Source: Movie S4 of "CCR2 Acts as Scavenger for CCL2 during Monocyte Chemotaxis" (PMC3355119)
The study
The authors release fluorescently tagged chemokines from a micropipette near freshly isolated, untransfected primary human monocytes and film them by time-lapse confocal microscopy, to study how the cells and the chemokine behave in a gradient.

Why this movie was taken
It is a specificity test. The micropipette releases a mixture of 1 µM CCL2-mCherry (red; a ligand of CCR2, which monocytes express) and 1 µM CCL20-EYFP (green; a ligand of CCR6, which monocytes are reported not to express). Both are tagged proteins supplied from outside; the cells themselves carry no fluorescent marker. The cells are on glass coated with poly-D-lysine and Matrigel, at 37°C. Single panel: red and green fluorescence, recorded simultaneously, overlaid on the transmitted-light image (DIC settings, called "phase" by the authors; grey). 63× objective, one frame every 5 s, 148 frames; printed clock in min:s, 00:00 to 12:15. No scale bar is visible in the frames provided.

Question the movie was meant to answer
How do the monocytes respond to the mixture, and where, if anywhere, does each chemokine's fluorescence appear in relation to the cells over time?

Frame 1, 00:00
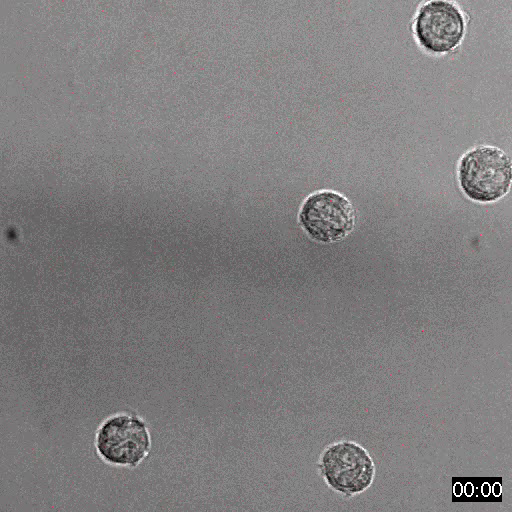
Five freshly isolated human monocytes sit on the Matrigel-coated glass, resting and unpolarized. Each is nearly round, with only a few small membrane projections at its rim and no broad lamellipodium or trailing tail, so none has committed to a direction. Monocytes normally sense CCL2 through CCR2, a Gi-coupled receptor. In chemotaxing leukocytes generally, stronger signalling on the side facing the source drives actin polymerization there, while myosin contracts the rear. Ligand-bound receptors can also be internalized, carrying chemokine into endosomes.

The pipette mixture separates receptor-dependent handling from general uptake. If CCR2 captures its ligand, CCL2-mCherry should collect on or in the cells. CCL20-EYFP, whose receptor CCR6 is reportedly absent, should stay outside unless the cells take up fluid or bind chemokine nonspecifically. EYFP dims in acid, so missing CCL20 signal inside endosomes would be weaker evidence than missing signal at the surface.

At this point neither chemokine is detectably concentrated on or inside any cell, and no plume is evident in the medium; the scattered single-pixel specks look like detector noise. The broad dark shadow across the field is possibly the out-of-focus pipette, but it does not establish where the source is. This frame is therefore the baseline for both cell shape and chemokine uptake.

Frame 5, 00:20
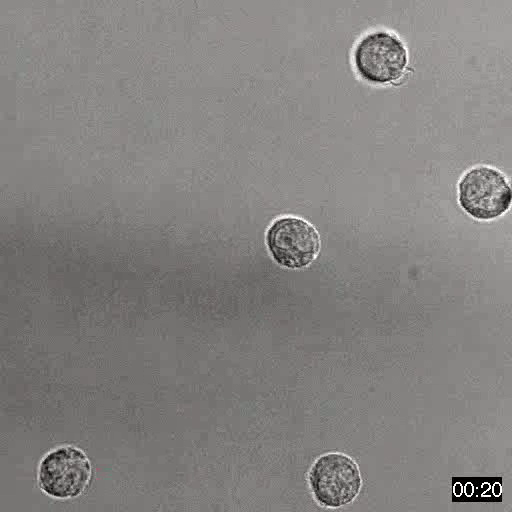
The monocytes are starting to differ in how firmly they hold the substrate, and one is extending membrane. The cell nearest the top edge has pushed out a thin, curved veil on one flank, clearest by 00:15–00:20. This is probably an actin-driven ruffle enlarging its earlier small projections. It could be exploratory or an early response to CCL2, since neither the source direction nor a chemokine signal is visible.

The whole field jumped because the stage was moved. After allowing for that, the upper cell and lower-left cell keep their spacing, so both seem anchored. The other three shift against them, the rightmost by about a cell diameter in 20 s. These cells stay round with no leading edge, and this is faster than monocytes usually crawl. They are more likely loosely attached and carried by flow, so this is not evidence of chemotaxis. The lower-right cell slows, possibly as it gains adhesion.

Neither CCL2-mCherry nor CCL20-EYFP is yet concentrated on any cell.

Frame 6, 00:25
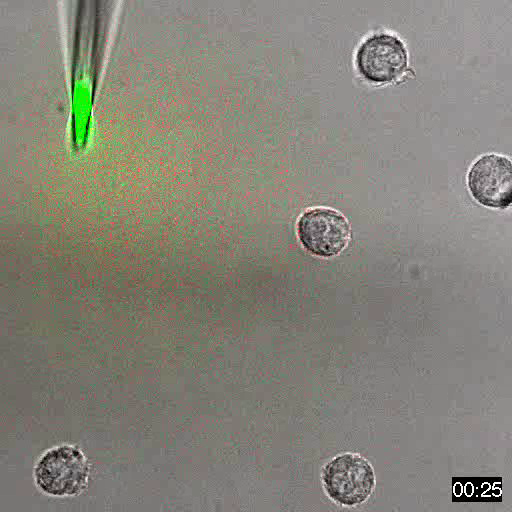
The monocytes now face a defined chemokine source. The pipette tip has come into view, and CCL20-EYFP and CCL2-mCherry are both spreading from it, strongest near the tip and fading toward the distant cells. The central cell, among the nearest, already has a faint CCL2-mCherry rim with no matching CCL20-EYFP rim. This is probably CCL2 binding surface CCR2, which can happen within seconds, but one faint frame in a noisy plume is only suggestive. No internal spots of either chemokine are evident.

No cell has formed a leading edge toward the pipette. The central cell, still round, moves more than half a diameter away from it in 5 s, while the upper and lower-left cells barely move; flow still fits better than crawling. The upper cell's veil appeared before any visible chemokine, on its flank away from the tip, so it was probably exploratory. The broad shadow persists apart from the pipette, so it probably was not the pipette.

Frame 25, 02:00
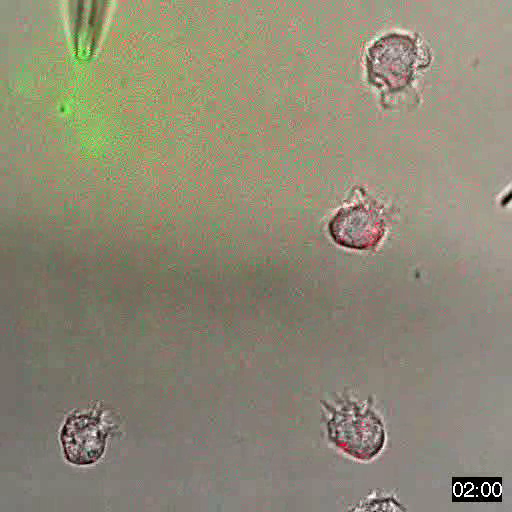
The monocytes answer the chemokine within seconds, and they collect CCL2 selectively. By 00:30–00:35, only 5–10 s after it appears, all four cells that stay in view bear spikes or ruffles, probably Gi-driven actin assembly, though the onset of flow coincides. Protrusion starts before it is oriented: the central cell's ruffles face mainly away from the tip until about 01:35, then shift to its up-field side, and the upper cell's broad veils still face away.

The central cell's CCL2-mCherry rim persists, strengthening the case for surface binding, then concentrates into patches on the flank away from the tip, where it had ruffled. The lower-right cell gains rim signal by 00:40 and later a patch at its back; the lower-left collects little. CCL20-EYFP stays dimmer over the cells than in the haze beside them, although it is plain near the tip and on a debris particle. CCR2 capture followed by clustering or endocytosis is the likely cause, but this overlay cannot separate surface from internal patches.

The central cell stops drifting by 00:35–00:40, suggesting firmer adhesion. Both lower cells polarize, projections ahead and a smooth rear behind, and from about 01:30 advance broadly toward the pipette's side of the field, probably early chemotaxis, though flow may contribute.

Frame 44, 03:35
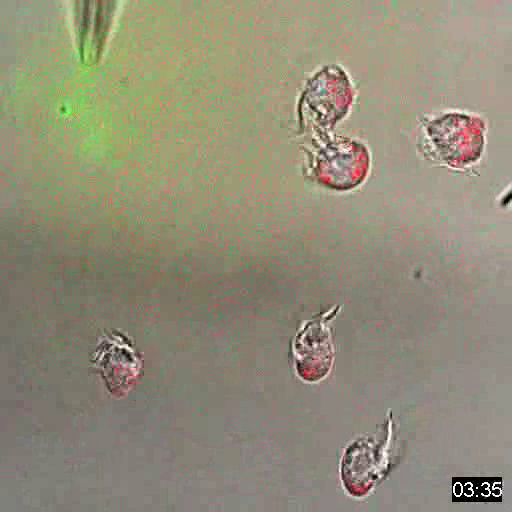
The monocytes are now chemotaxing, each dragging a growing CCL2-mCherry load at its rear. Over 95 s the upper cell travels toward the source and slightly down the field, while the lower cells advance up it from different sides, each by one to two cell diameters, and fixed debris stays put. Such converging paths argue against flow, which I had left open. The upper cell's veils swing from its far side to the tip-facing side by about 03:05, so it has probably reset its actin polarity to the gradient. It then meets the central cell, their projections touching.

CCL2 now marks the upper and lower-left cells too, and a strongly loaded newcomer crawls in behind a broad ruffled front. Spots lie within the cell bodies as well as at the rim, favouring CCR2-mediated endocytosis, with vesicles probably carried rearward; surface clusters remain possible. No cell gathers CCL20-EYFP, even those nearest its plume, so nonspecific surface binding looks unlikely, though acid quenching could hide internalized EYFP.

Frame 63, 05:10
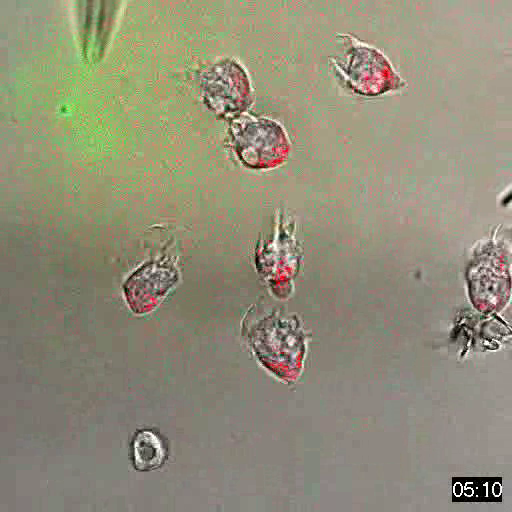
The monocytes keep chemotaxing as strongly polarized cells, with exploratory protrusions ahead and contractile rears carrying CCL2. The first six all make net progress toward the source, the lowest cell travelling about three cell diameters in 95 s. The upper and central cells advance together, staying close or touching. The lower-left cell steers by choosing between fronts: it splits its leading edge by 04:30, then follows the branch angled away from the tip's side, so its path is not perfectly direct.

CCL2-mCherry keeps collecting rearward, filling the central cell's tapered rear at 04:40 and a constricted knob behind the lower-middle cell. These rears are probably myosin-driven uropods gathering CCR2-ligand vesicles. Another CCL2-loaded monocyte enters, hauling debris.

A small, smooth cell with a ring-like centre drifts in across the monocytes' paths without visible CCL2. It is probably a red cell, though a lymphocyte is possible. Red cells commonly carry DARC, which binds several inflammatory CC and CXC chemokines (PMC3246497), so its identity does not by itself explain the missing signal, and its short, distant exposure makes it a weak control. Even the cells nearest the CCL20-EYFP plume show no cell-associated CCL20.

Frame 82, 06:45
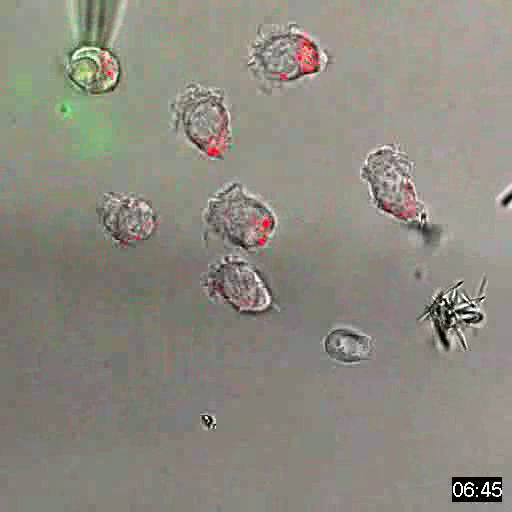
The leading monocyte completes its chemotaxis and probably chokes the source. It separates from its neighbour, its front spikes cross the pipette mouth at about 06:00, and its body rounds against the tip by 06:35, with CCL2-mCherry still on its far side. The chemokine haze begins to fall at about 06:05–06:10, near the tip first and several seconds later across the field, and has more than halved by 06:45. This gradual fall from first contact favours obstruction by the cell, although reduced pipette output would look the same. A round compartment in the cell then shows CCL20-EYFP with weaker mCherry-range signal, both above the nearby haze. It could be trapped or engulfed pipette mixture, or plume light at the tip, so it is not evidence of specific capture.

As the plume collapses, the four middle monocytes swap pointed fronts for broader ruffles and nearly stall after about 06:15–06:30, probably because their directional CCR2 input has weakened. The cell farthest up the field still advances with a bright, compact CCL2 rear, while the lowest cell's load fades, perhaps through focus or redistribution.

The debris-hauling cell stretches and escapes the main clump, showing real traction. The smooth cell and a particle drift together outward and up-field, so flow cannot be carrying the cells that converge toward the tip. The smooth cell still gathers no CCL2.

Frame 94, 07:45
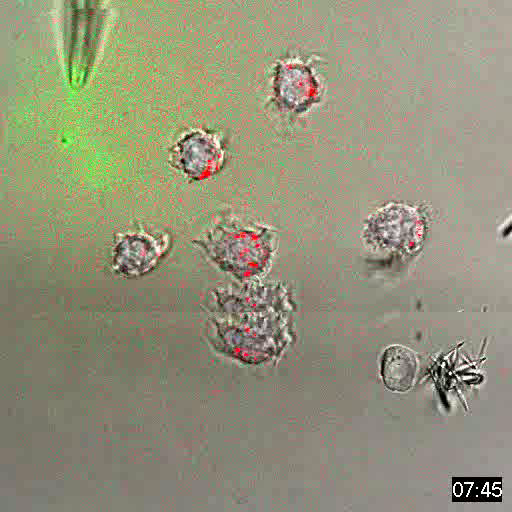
The monocytes lose their polarity while the chemokine source is weak, then restart protrusion when it returns. By 07:15–07:25 the middle cells have withdrawn their broad fronts into rounded bodies, some ringed by a thin skirt, and made no further headway. This fits polarity that needs continuing CCR2 input, though desensitization could contribute.

The cell at the pipette vanishes partway through the 07:30 scan, far too fast for crawling, and the plume returns in the next frame. The chemokine spreads outward, bright near the tip at 07:35 but reaching the far cells only by 07:40–07:45, so this is real release rather than a detector change. The sequence strengthens the plugging idea, although a pressure pulse could have expelled the cell. Within 5–10 s of the plume's return several monocytes put out veils and spikes, in mixed directions, so actin has reactivated before a common axis is visible. The lowest cell had begun a small protrusion by 07:30, so not every one needs the new chemokine. Its doubled appearance at 07:45 comes from stage movement mid-scan, not division.

CCL2-mCherry persists in the cells but spreads from some compact rear loads, suggesting they depend partly on polarity. While the plume was off, a CCL20-EYFP patch near the tip kept glowing after its mCherry haze had gone, so some CCL20 is probably stuck to the substrate. When the plume returns, the nearer cells stand out against the haze without distinct CCL20 spots.

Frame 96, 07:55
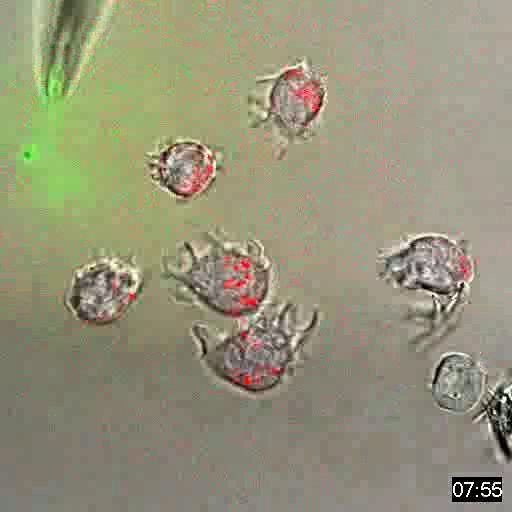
The monocytes are beginning to regain a common polarity as chemokine continues to flow. The middle and lowest cells raise curled veils and spikes on their upper, source-facing sides, opposite smooth rounded rears. The debris-hauling cell narrows into an irregular front toward the pipette's side. This shared axis is probably renewed CCR2 signalling biasing actin assembly up the gradient. It remains incomplete: the central cell stays nearly round, with spikes on opposite sides, and the upper cell also extends projections sideways and down. All the cells, including the smooth one, look about a quarter larger because magnification rose, so this is neither swelling nor spreading, and I cannot claim resumed crawling from these 10 s.

CCL2-mCherry is now resolved as many separate spots within the cell bodies, still mostly away from the source. This favours endocytic vesicles, although the sharper view could explain why the central cell's patch seems to break up. CCL20-EYFP remains a plume haze without matching spots.

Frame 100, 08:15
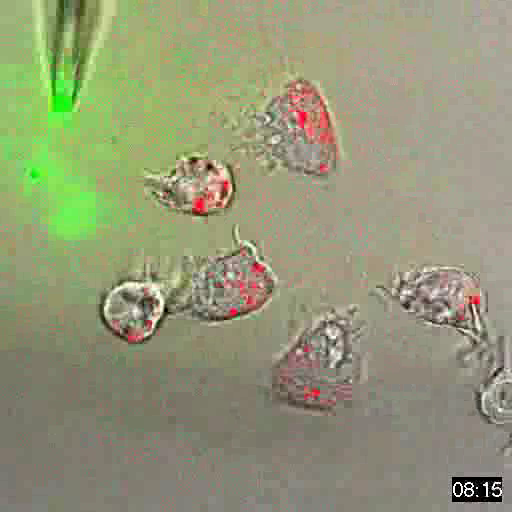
The monocytes regain polarity toward the renewed chemokine source, and several are already moving again. Measured against a substrate-bound speck, the upper cell's rear advances toward the tip by about a third of a cell diameter between 08:00 and 08:15. It raises a broad fringe of veils facing the tip and draws its opposite side into a smooth rear. The central cell loses its opposing spikes and extends one pointed front sourceward, and it, the middle and the debris-hauling cells creep forward too. This probably reflects CCR2 input concentrating actin assembly up the gradient. The cell on the tip-side flank rounds up instead, joined to the middle cell by a thin strand.

The lowest cell drops one of its two fronts and gathers behind the other. Its body shifts less than half a diameter, slightly up-field and outward, which is within crawling speed; the larger jump of the whole field at 08:15 is stage movement. Its heading is still imperfect, probably because it follows the surviving front rather than the steepest gradient.

CCL2-mCherry gathers into larger clumps at the central and debris-hauling cells' rears, consistent with vesicles clustering as polarity returns. CCL20-EYFP brightens at the tip and in the plume, without matching spots in the monocytes, strengthening the selectivity.

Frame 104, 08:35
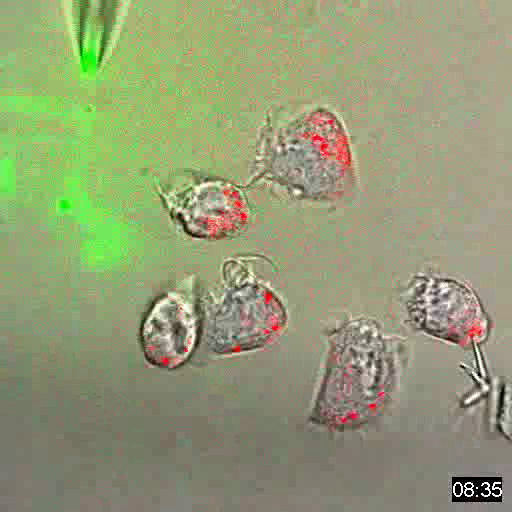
The monocytes keep turning renewed polarity into movement: relative to the bound speck and debris, the upper, central, middle and debris-hauling cells each advance toward the source by roughly a quarter of a cell diameter. The lowest cell moves up-field by about the same distance behind its veils, its path now better aligned. The tip-side cell changes from round to oval with a small veil at its up-field end. Meanwhile the pipette withdraws about one cell diameter by 08:25, which may turn the gradient more up-field; the fronts there could follow it, but they already pointed that way.

Thin projections from the upper cell reach the central cell again. CCL2-mCherry gathers along the middle and lowest cells' rear margins and in the knob where the debris-hauling cell drags its load, probably vesicles sorted rearward as cells crawl.

The bright CCL20-EYFP patches beside the cells stay put as the tip leaves, again suggesting CCL20 stuck to the substrate. The monocytes still show no CCL20 spots.

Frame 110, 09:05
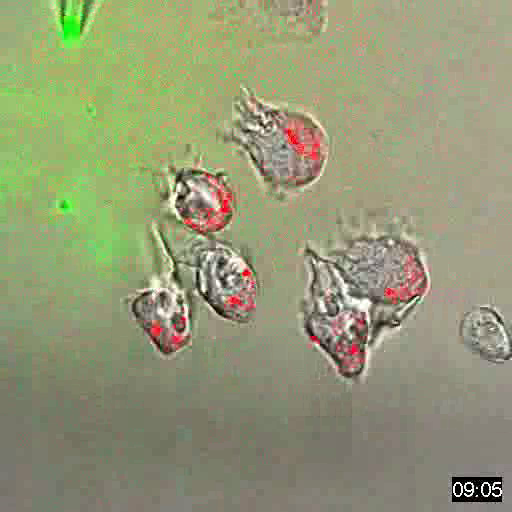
The monocytes now crawl efficiently toward the up-field source as the pipette withdraws further. The debris-hauling cell gains about a cell diameter behind a fringed front. The lowest and middle cells narrow and advance about half a length, and the upper cell focuses its veils into a pointed, tip-facing front. This probably reflects CCR2-biased actin assembly ahead with myosin squeezing the rear. The central cell instead withdraws its front and nearly rounds by 08:50 before putting out new spikes. By 09:00 the debris-hauling cell and its load have collided with the lowest cell, whose front still extends past them.

CCL2-mCherry stays rearward in most cells. A spot on the lowest cell's flank moves little as the front passes it, so crawling alone can shift cargo toward the rear. The smooth cell, which had slipped to the edge of view by 08:40, probably drifts back: it shows a dark-centred ring while out of focus at 08:45–08:55, then its smooth face again, still without CCL2. That profile favours a red cell.

The CCL20-EYFP patches dim in place, as slow release or bleaching of bound protein would do; the monocytes still gather none.

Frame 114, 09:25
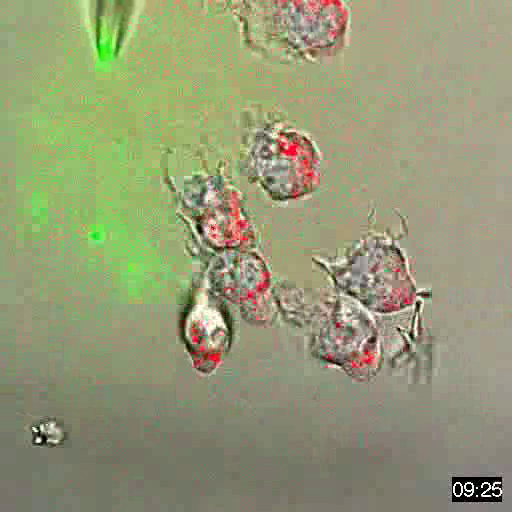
The monocytes keep chemotaxing up-field, converging until several touch. Relative to the substrate, most advance about a third to a half of a cell diameter; the debris-hauling cell gains slightly more. The central cell repolarizes, stretching behind long spikes by 09:20, with the middle cell's front against its rear. The lowest cell, crowded by its neighbour, appears to send a new ruffled front sideways toward the pipette's side, probably actin assembly redirected around an obstacle. The tip-side cell becomes a bright teardrop with a narrow up-field neck, suggesting a contracted, less-spread body.

CCL2-mCherry packs into the tip-side cell's rear, while the upper cell rounds with its brightest clump nearer its up-field side, so cargo does not track the rear strictly. A more distant up-field monocyte also carries CCL2. The smooth cell drifts out again without any.

CCL20-EYFP patches keep their place beside the debris through a stage shift, further supporting adhesion to the substrate; the monocytes show no distinct CCL20 spots.

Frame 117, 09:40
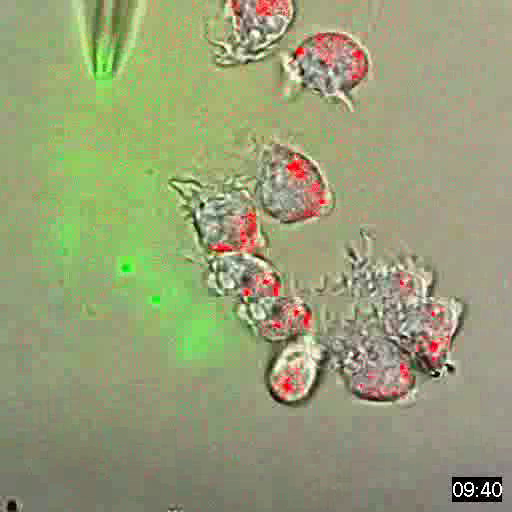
The monocytes keep converging on the pipette from both sides. Two cells beyond the group push veils and spikes back down-field, toward the tip, and carry CCL2-mCherry on their far sides, while the central, middle and lower cells point up-field with CCL2 behind. Opposed fronts around one source argue strongly for chemokine-biased actin polarity rather than a shared drift. The upper cell sharpens a front facing the tip; its CCL2 runs along the flank away from the tip, so I overstated its misplaced cargo.

The bright tip-side cell rounds and swings behind the middle cell, its neck apparently acting as a tether. It is probably weakly attached and pushed by flow or pulled by its neighbour; its rear CCL2 load loosens into scattered spots.

The second "middle cell" at 09:40 is a scan duplicate from stage movement, not division: a CCL20-EYFP speck is doubled similarly. The CCL20 patches shift with the stage rather than the pipette, supporting substrate attachment, and no monocyte gathers CCL20.

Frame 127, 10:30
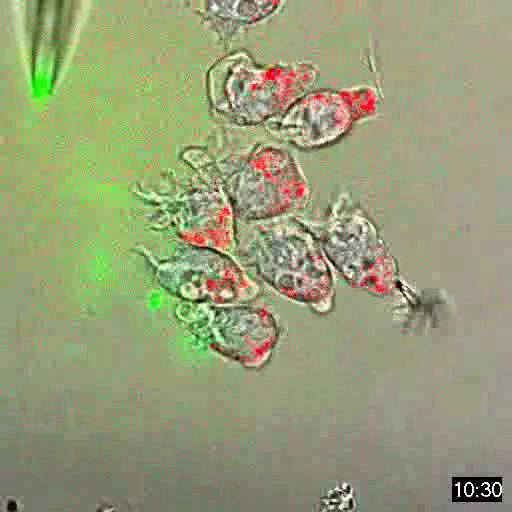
The monocytes crawl together toward the pipette as it retreats about one and a half cell diameters from them, mainly in two steps at about 09:50 and 10:05. Against the stationary substrate, the lowest cell gains between one and a half and two diameters. The central and middle cells aim long spikes at the tip, and the two up-field cells still approach from the other side. One of these forms a constricted uropod packed with CCL2-mCherry by 10:30, probably actomyosin squeezing its rear around vesicles. The lowest cell's small tail knob is nearly empty, with CCL2 just ahead of it, so a constricted rear need not hold the cargo.

The bright tip-side cell recovers: by 10:05 it sends spikes toward the source, then ruffles, darkens and advances, so its earlier loss of traction was reversible. The debris-hauling cell pulls clear of the lowest cell, its load trailing on a thin tether.

The tip-side cell's front now overlaps the glass-attached CCL20-EYFP patch. The EYFP signal there probably belongs to the patch and plume, since no distinct CCL20 spots appear, while its CCL2 gathers along the rear.

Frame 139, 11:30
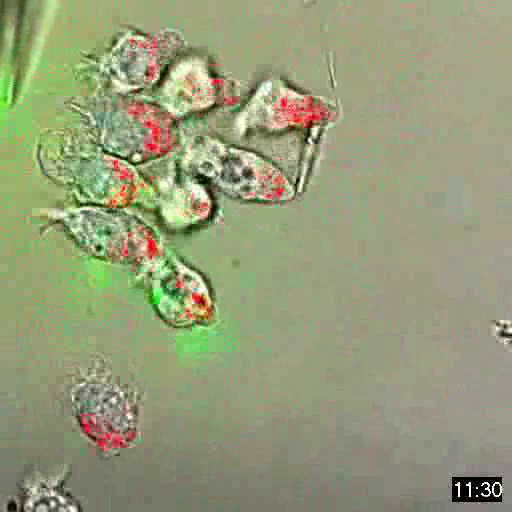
The monocytes follow the retreating source, now mostly as a crowd of cells lined up front to rear. The upper cell advances about two diameters in 60 s behind a spiky, source-facing front. The topmost cell also joins the crowd, while a floating clump drifts outward and up-field, so flow is not carrying the cells toward the tip. From 10:40 a new monocyte crawls in from down-field, ruffles ahead and CCL2-mCherry packed behind, so recruitment continues.

Crowding is probably costing some cells traction: one up-field cell rounds by 11:10 and the lowest cell by 11:30, both hemmed in by neighbours. The other up-field cell lags. A thin fibre on its CCL2-filled tail travels with it by about half a diameter, so it is dragged rather than fixed; from 11:15 the debris-hauling cell's load also swings against that tail and may add resistance.

The tip-side cell stretches a neck toward the middle cell, then shortens behind it. It crosses the stationary CCL20-EYFP patch without displacing it, and a bright EYFP point seen through its body is the substrate speck, still in its old place. Faint EYFP overlaps CCL2 in its rear and the central cell's; patch or plume light is likely, but minor fluid uptake is possible.

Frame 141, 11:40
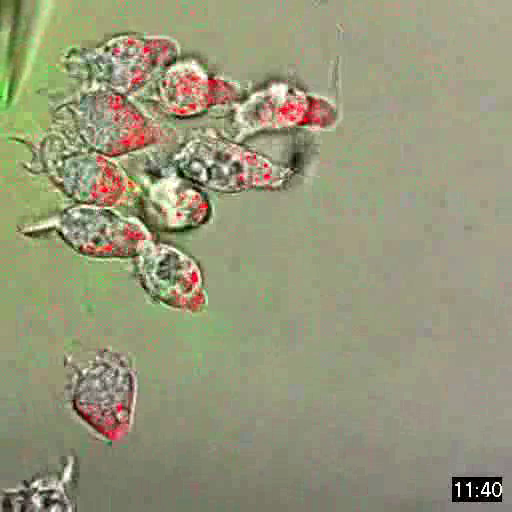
The monocytes keep pressing toward the source, each pushing a front ahead while its CCL2-loaded rear tapers. The down-field newcomer advances by about a sixth of its length, its rear drawn into a wedge tipped with CCL2-mCherry, as expected if myosin squeezes vesicles backward. The cell just ahead of the tip-side cell thrusts out a thin spike about half a body length long. It points past the tip rather than at it, so it is probably exploratory. The lagging cell's front advances slightly while its CCL2-filled rear stays put. The neighbour's hauled load, which had reached that rear, swings out of focus, so whether it restrains the cell is uncertain.

The glass-attached CCL20-EYFP patches fade together, while more CCL2 spots resolve inside a rounded cell. Focus has probably risen away from the glass, though weaker release could contribute. EYFP also vanishes from the tip-side cell's rear while its CCL2 remains. That overlap was therefore probably patch or plume light, weakening my fluid-uptake suggestion. A spiky cell at the lower edge shows no clear CCL2, perhaps because it is still far from the source.

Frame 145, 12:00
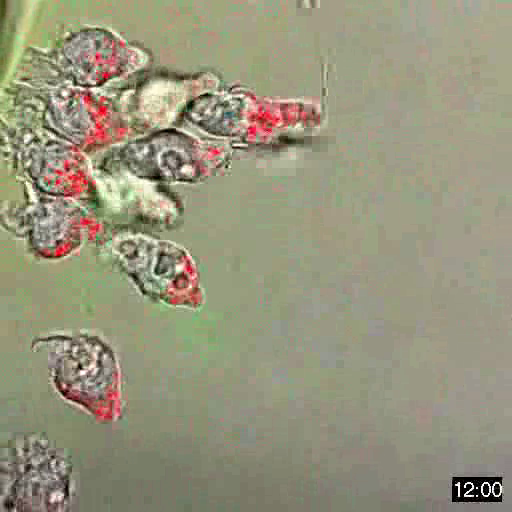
The monocytes press toward the retreating pipette, and the lagging cell uncouples front from rear. It slips a narrow projection into the gap ahead, then moves its body forward nearly a diameter while its CCL2-mCherry-filled rear moves only about a quarter as far, stretching into a column. Actin probably drives the front while adhesion restrains the rear. Nearby fibrous debris shifts with that rear, favouring a tether, though not a fixed anchor.

The two rounded cells also move sourceward, squeezed among their neighbours. They turn bright and blurred as their CCL2 fades, so they have probably been lifted out of focus rather than lost cargo. One looks greenish, but without distinct CCL20-EYFP spots.

The leading cells line up abreast with spikes toward the tip; the spike I called exploratory curves tipward before giving way to ruffles, so it may have been responding. Down-field, the newcomer curls out a long spike, and the spiky cell swaps its upright projection for ruffles as it moves into view, perhaps with faint CCL2.

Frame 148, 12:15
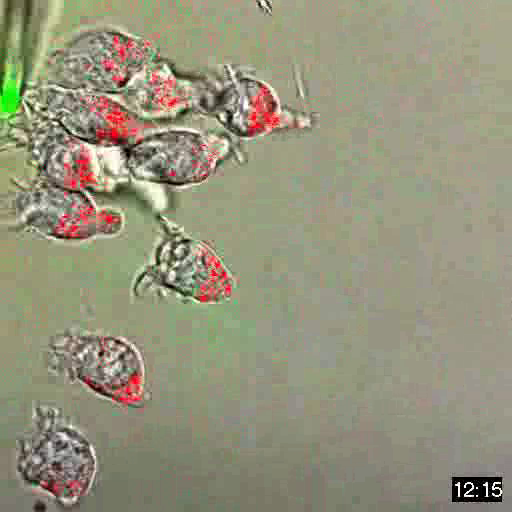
The monocytes end the movie still pressing toward the pipette, and the lagging cell brings its rear back into step. Its stretched column tapers by 12:05, then shortens into a thin, nearly empty tail while CCL2-mCherry ends up packed in the back of its body. Partial loss of adhesion plus actomyosin contraction would explain this. The fibre shifts with the tail, strengthening the movable-tether idea.

The leading cells lengthen behind tip-facing spikes, and the lowest of them squeezes CCL2 into a constricted rear knob. The tip-side cell sends one front to the tail of a rounded neighbour and a second, curled front toward the source.

The upper rounded cell returns to focus with CCL2 spots, confirming it had not lost its cargo. The spiky down-field cell now has CCL2 at its rear, so it too has probably responded. CCL20-EYFP blazes in the reappearing tip, yet even adjacent monocytes show no spots. Selective CCL2 capture therefore holds to the end, although acid-quenched CCL20 inside cells remains possible.

